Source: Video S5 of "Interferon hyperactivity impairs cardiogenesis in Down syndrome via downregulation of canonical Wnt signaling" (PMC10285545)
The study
The authors differentiate human induced pluripotent stem cells (iPSCs), from people with Down syndrome (trisomy 21) and congenital heart defects and from healthy donors, into cardiac cells, and test what interferon signalling does in this process.

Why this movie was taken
It is one of three companion movies (control line C68 with DMSO; Down syndrome line D49 with DMSO; line D49 with 1 µM tofacitinib, a JAK inhibitor). This one should be the inhibitor-treated D49 culture, on day 13 after induction of monolayer cardiac differentiation. The methods give the inhibitor on days 0 to 3. It is a single greyscale transmitted-light view, apparently without fluorescent marker. The black corner brackets, the numbers 3.3, 4 and 5 and the central cross appear to be an eyepiece or camera framing reticle, not part of the sample. Frame interval, playback speed and scale are not stated; no clock or scale bar is visible in the frames supplied.

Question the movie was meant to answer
Does any part of the culture move on its own, and if so where, how often, how regularly and how strongly?

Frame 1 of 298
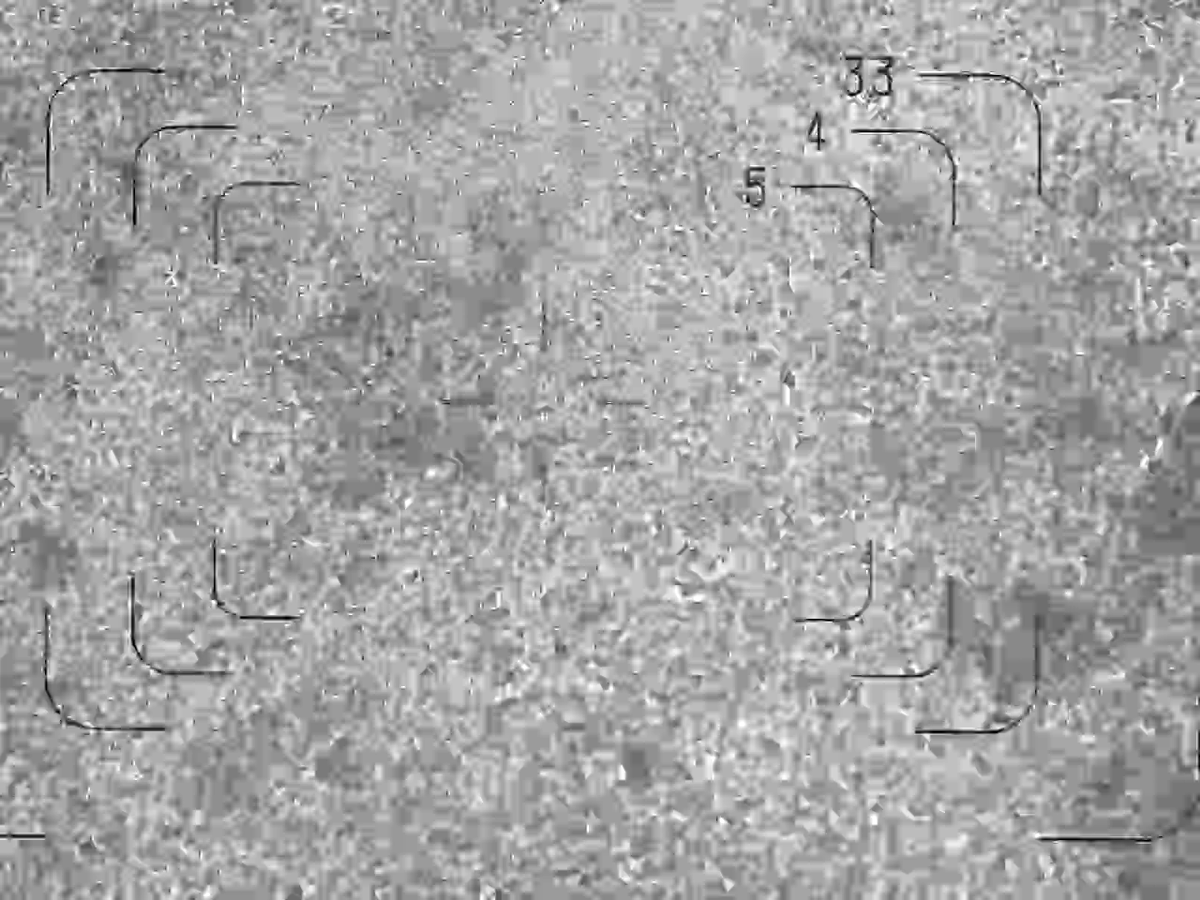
This culture is a sheet of Down syndrome iPSC derivatives (line D49), 13 days into cardiac differentiation. In such cultures, cardiomyocytes normally mix with non-muscle cells. Immature cardiomyocytes fire on their own, through pacemaker currents and rhythmic calcium release from the sarcoplasmic reticulum. Each action potential admits calcium, which triggers further release and sarcomere shortening, and gap junctions carry the impulse onward so that coupled cells contract together and tug on passive neighbours.

Chromosome 21 carries four interferon receptor genes, so trisomic cells tend to signal too strongly through JAK kinases and STATs (PMC10260402). Tofacitinib was present only on days 0 to 3, when pluripotent cells normally become mesoderm and start toward cardiac fates. Beating by itself would therefore not report a drug effect. Any difference from untreated cells would reflect a lasting change in how many cardiomyocytes formed and how well they connect, rather than acute drug action, and judging it needs the companion movies.

At this moment the cells form an apparently continuous, crowded layer, with finely granular texture and no obvious bare gaps. Broad darker areas, near the centre and toward one edge, are probably thicker, multilayered tissue, though compression blurs cell borders. Without a marker, cardiomyocytes cannot be identified, and one frame cannot show whether any are contracting.

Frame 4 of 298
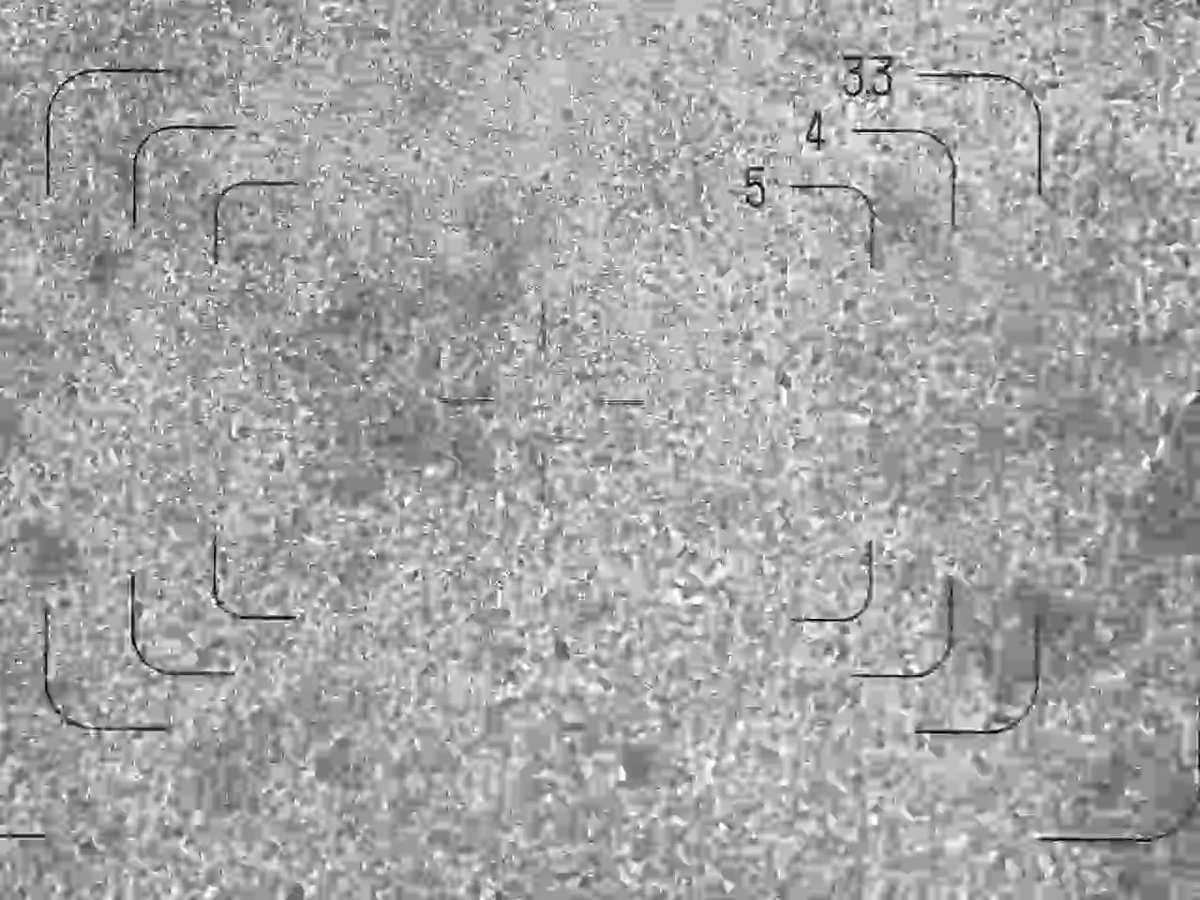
Contractile cells are already at work in two places. Tissue near the lower margin, right of centre, slides toward that margin over these four frames, by roughly 0.7% of the field width. Tissue in and above the centre creeps slightly the other way, up and to the left. The right margin stays nearly still, so the dish has not been knocked. Because the two areas move apart, no single pull explains both, and each is probably drawn toward its own group of shortening cardiomyocytes, with the layer between them stretched.

The motion is gradual rather than a jerk. It could be the slow onset of a contraction, or cells being dragged by muscle that fired earlier elsewhere, perhaps outside the view. The direction of pull shows where tension leads, not which cells generate it.

This reading is made with moderate confidence: early compression is severe and smears the fine grain, but a coherent shift of whole areas beside a fixed reticle is hard to produce by compression alone. Rhythm and strength cannot be judged yet.

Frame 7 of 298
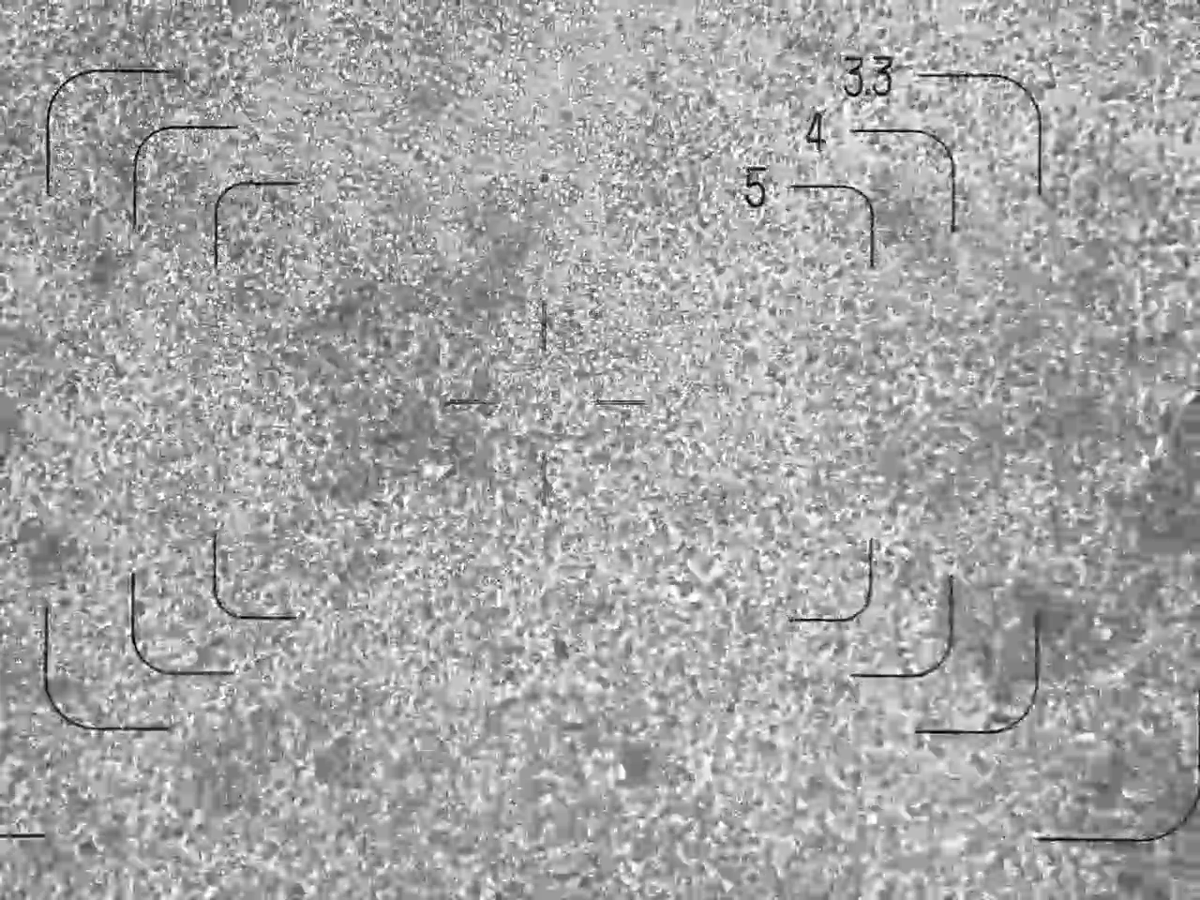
The cardiomyocyte network beats. Between frames 4 and 6 the thicker tissue near the centre, with the bright body at its lower edge, jerks up and to the left, and by frame 7 it has fallen back about halfway. An action potential has probably swept through coupled cells, releasing calcium and shortening their sarcomeres, so that passive neighbours are dragged along and then spring back as calcium is removed.

Most of the pull comes within one frame step, on top of the slow creep already under way, so the contraction has a gradual part and an abrupt part. In other iPSC-derived cardiomyocyte sheets, contraction can also show fast and slow phases (PMC7511828), though the cause here is open.

The tissue near the lower margin reaches its farthest position at about frame 5 and starts back as the central tissue is pulled. Its contraction therefore seems to lead that of the main area slightly, or to give way to it. The right margin stays nearly still. One beat says nothing about regularity.

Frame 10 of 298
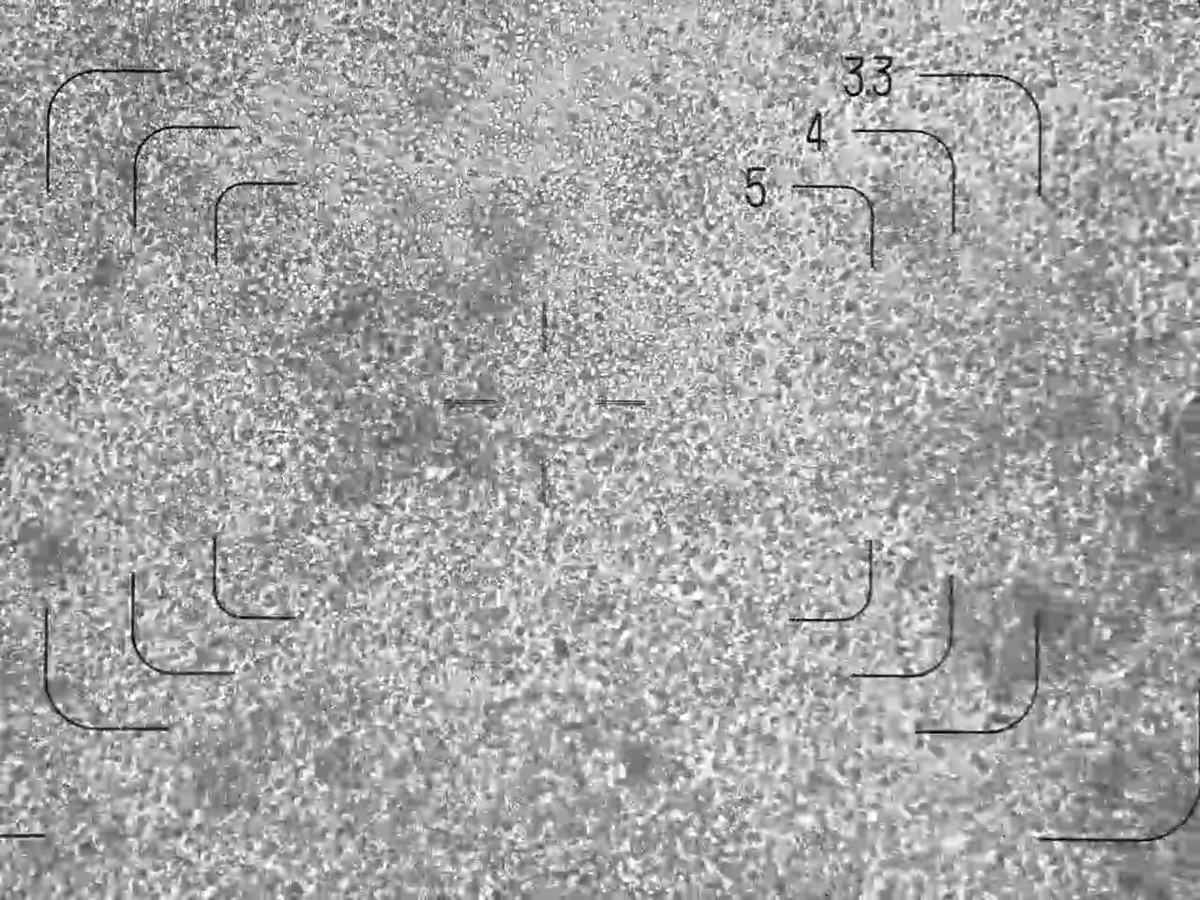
The cardiomyocyte network relaxes. The central tissue slides back down and to the right, toward its resting arrangement, losing about half of its remaining displacement by frame 8 and then returning more slowly through frame 10. Tissue near the lower margin returns at the same time and is back at rest by about frame 9, while the right margin stays nearly still.

Relaxation probably follows calcium's return to the sarcoplasmic reticulum and its export from the cell: cross-bridges detach, and stretched neighbours and attachments to the dish pull the cells home. A quick first phase and a slower second one have been measured in other iPSC-derived cardiomyocyte sheets, where slow relaxation was linked to calcium leaving through the sodium-calcium exchanger (PMC7511828). Motion alone cannot show that the same transport is responsible here.

The central tissue is not fully at rest by the current frame. The pull began within a frame or two, whereas the recoil has already taken four, the asymmetry expected of cardiac muscle.

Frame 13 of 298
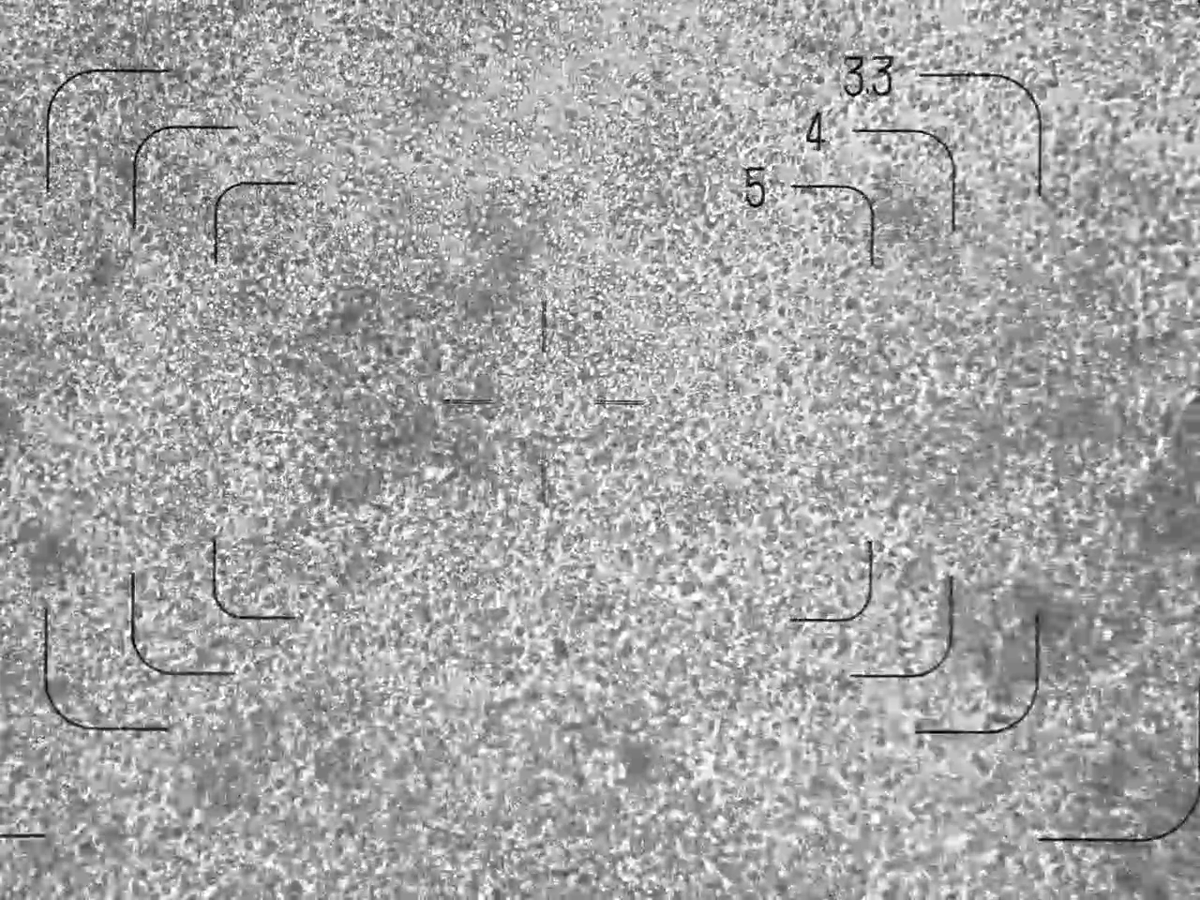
The cardiomyocyte network passes through its resting position and begins to tighten again. The central tissue reaches its lowest point at about frame 11 and by frame 13 has crept back up and to the left, a small fraction of the last pull. Tissue near the lower margin starts moving toward that margin over the same frames, so the two areas again draw apart while the right margin stays nearly still.

Full rest therefore lasts only about a frame. The slow tightening could be shortening that starts early, as calcium begins to rise before the main release, or contraction of cells elsewhere pulling passively on this tissue. Electrical activity cannot be seen in transmitted light, so these remain guesses.

The movement is small and the image is still sharpening, but the same slow approach preceded the last abrupt pull. That makes a second contraction likely soon, although a creep that fades without a twitch would be equally possible on this evidence.

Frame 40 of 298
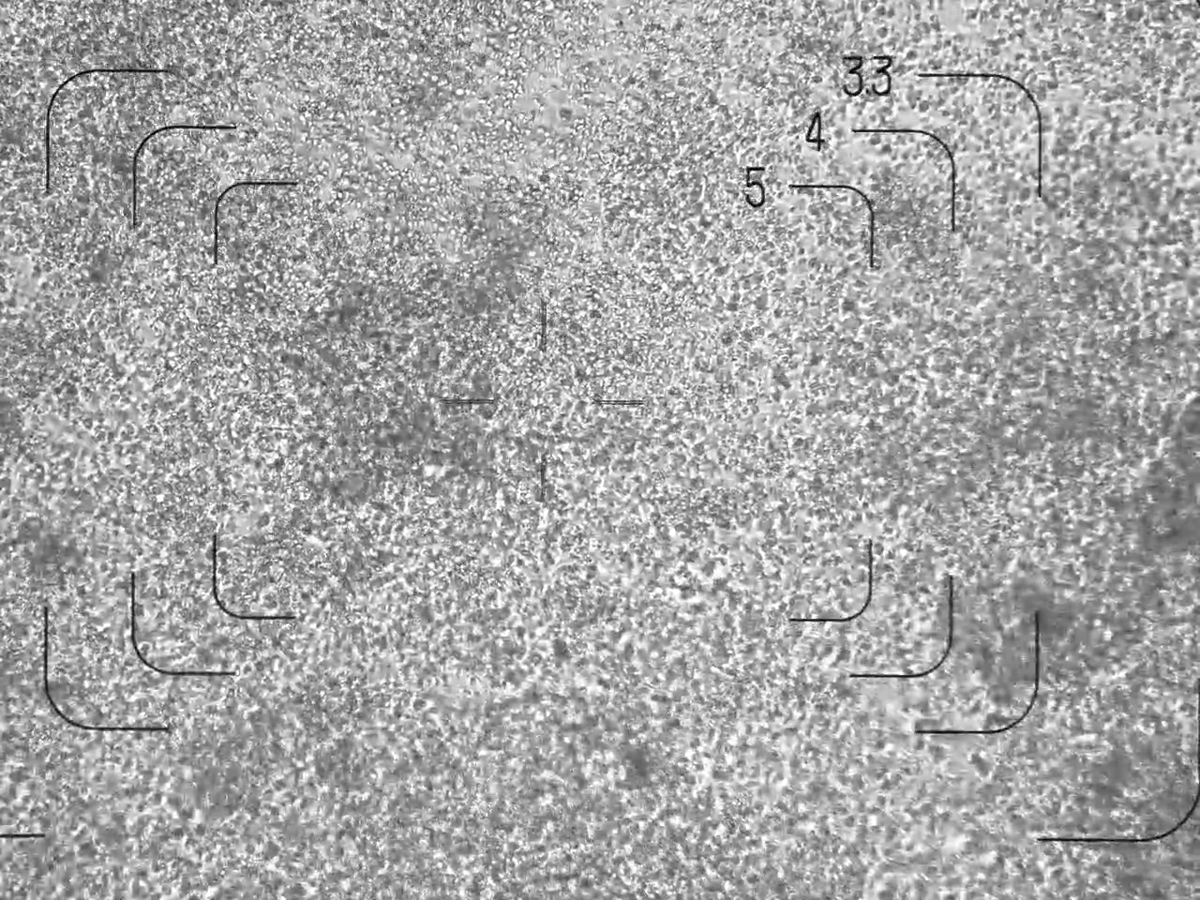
The cardiomyocyte network beats twice in this interval, at about frames 17 and 29, and is tightening toward another beat at the current frame. Each time the central tissue and its bright body creep up and to the left, jerk farther within about one frame, then recoil in two quick steps and a slower tail. The spacing is 12 frames, as it was from the beat near frame 5, which suggests a steady pacemaker reaching the same coupled cells.

The tissue near the lower margin moves with the same timing but not the same strength. It shifts only a little before the beats at 17 and 29, then much farther from frame 36 to 40, about three to four times the distance. Perhaps fewer cells there take part in some cycles, because the impulse fails in part of the patch, or calcium stores there do not refill in time.

At frame 40 the central tissue has covered about 40% of a full pull by creep alone. The right margin stays nearly still.

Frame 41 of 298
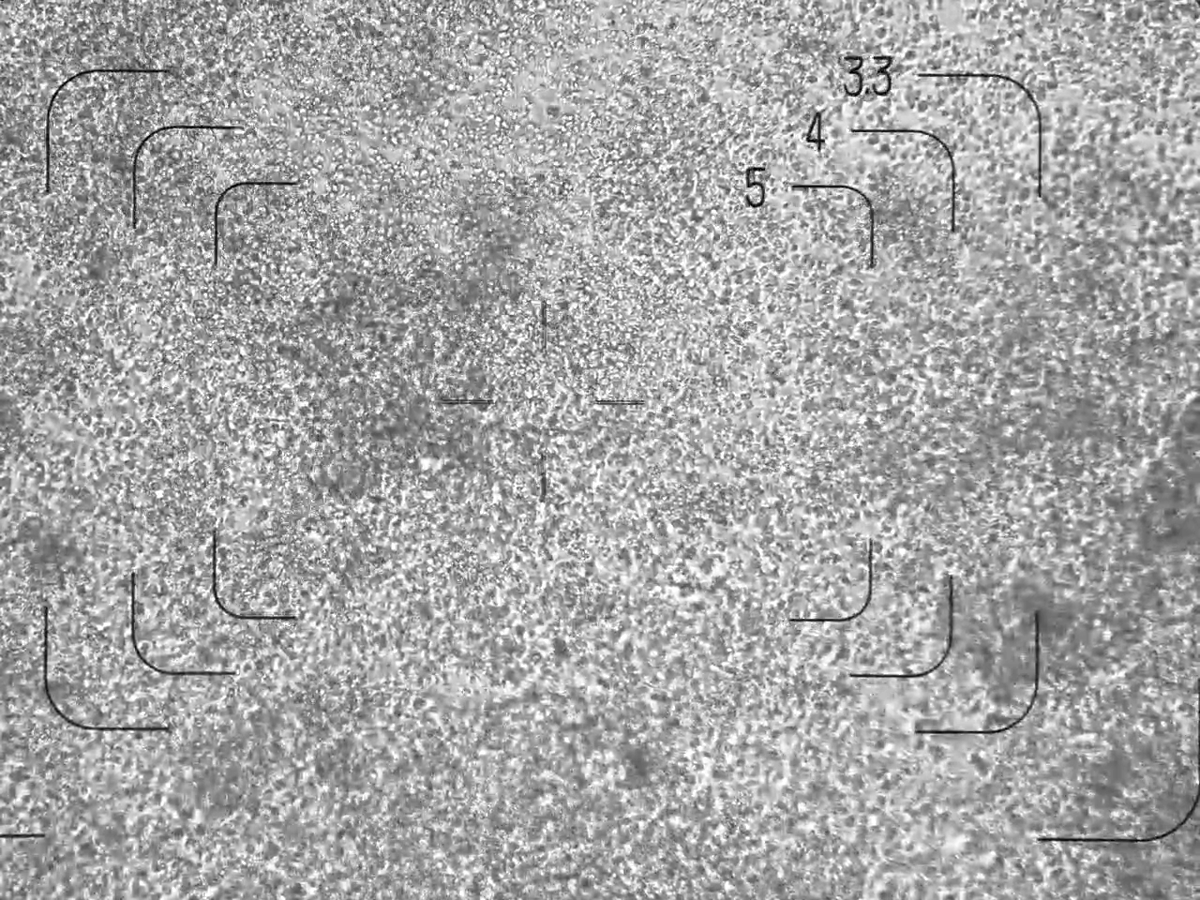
The cardiomyocyte network contracts abruptly. In one frame step the tissue in and above the centre moves up and to the left, more than doubling the displacement it had gained by slow creep; at its largest the pull reaches about 1.5% of the field width. The reticle and the right margin stay in place, so a jolt of the dish does not explain this.

The pattern of movement shows where the layer shortens. Tissue up and to the left of centre is squeezed together, losing up to about 8% of its area, while a band running through the centre-right and below the centre is stretched by about 5%. The contracting cardiomyocytes therefore probably lie mainly in the squeezed patch, and the thicker central tissue with the bright body is mostly dragged toward it. An action potential spreading through gap junctions would recruit such a patch almost at once.

Tissue near the lower margin is still displaced toward that margin, after its strong pull, and has just begun to return. It does not share the main patch's abrupt jerk.

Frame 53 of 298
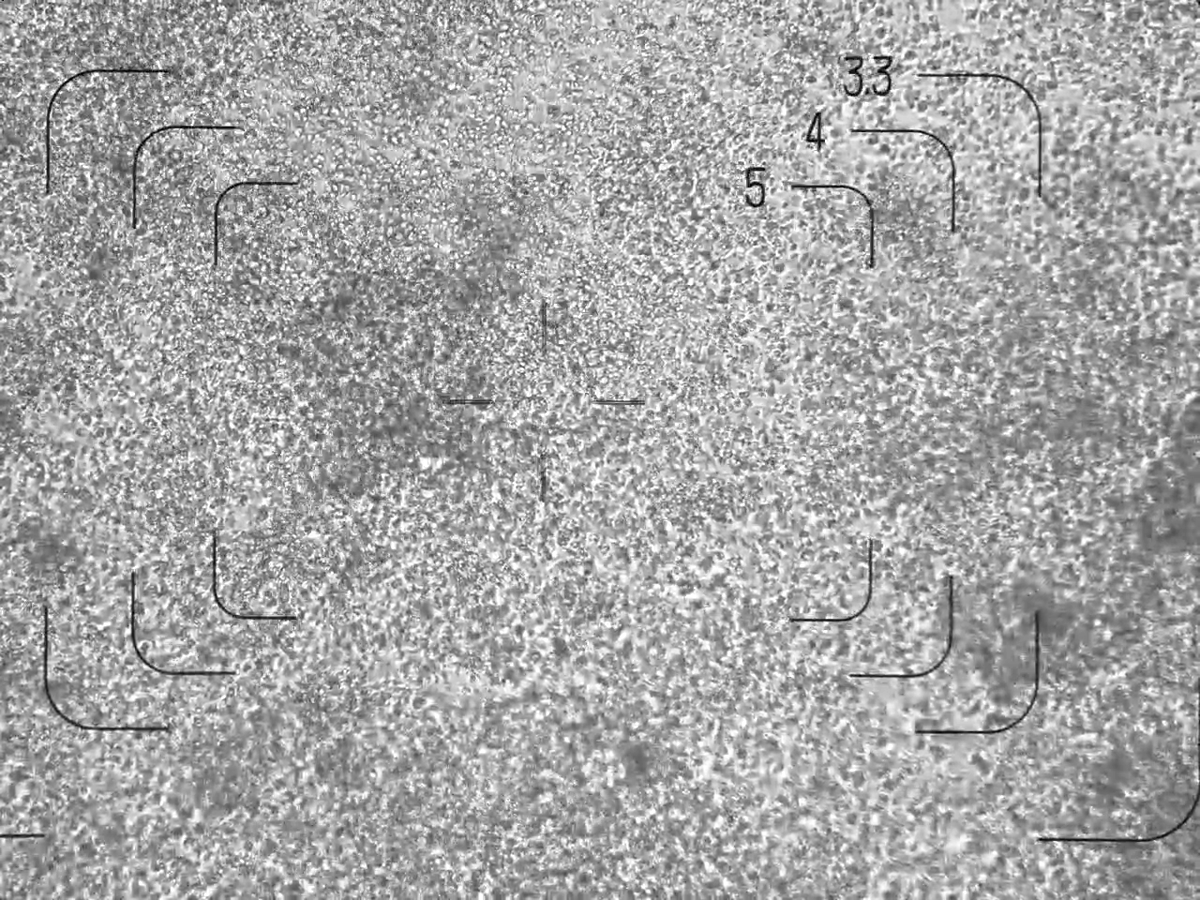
The cardiomyocyte network completes one beat and starts another. The central tissue and its bright body, drawn up and to the left at the last note, lose over half of that displacement in two frame steps, settle more slowly to a resting point at frame 47, then creep back over the next five frames before the abrupt pull at 53. Recoil probably follows calcium's return to the sarcoplasmic reticulum and export from the cell, with stretched neighbours and attachments springing back. The early creep shows that tension builds before the main twitch, in these cells or in others that pull on them.

The tissue near the lower margin has returned from its strong pull by frame 44, then shifts toward that margin again before frame 53, but only about a third as far. The main patch, by contrast, pulls equally hard both times. The two areas thus share a rhythm while differing in strength.

The beats are 12 frames apart. If the movie plays in real time near video rate, that is about 150 beats per minute; the true rate is unknown. The right margin stays nearly still.

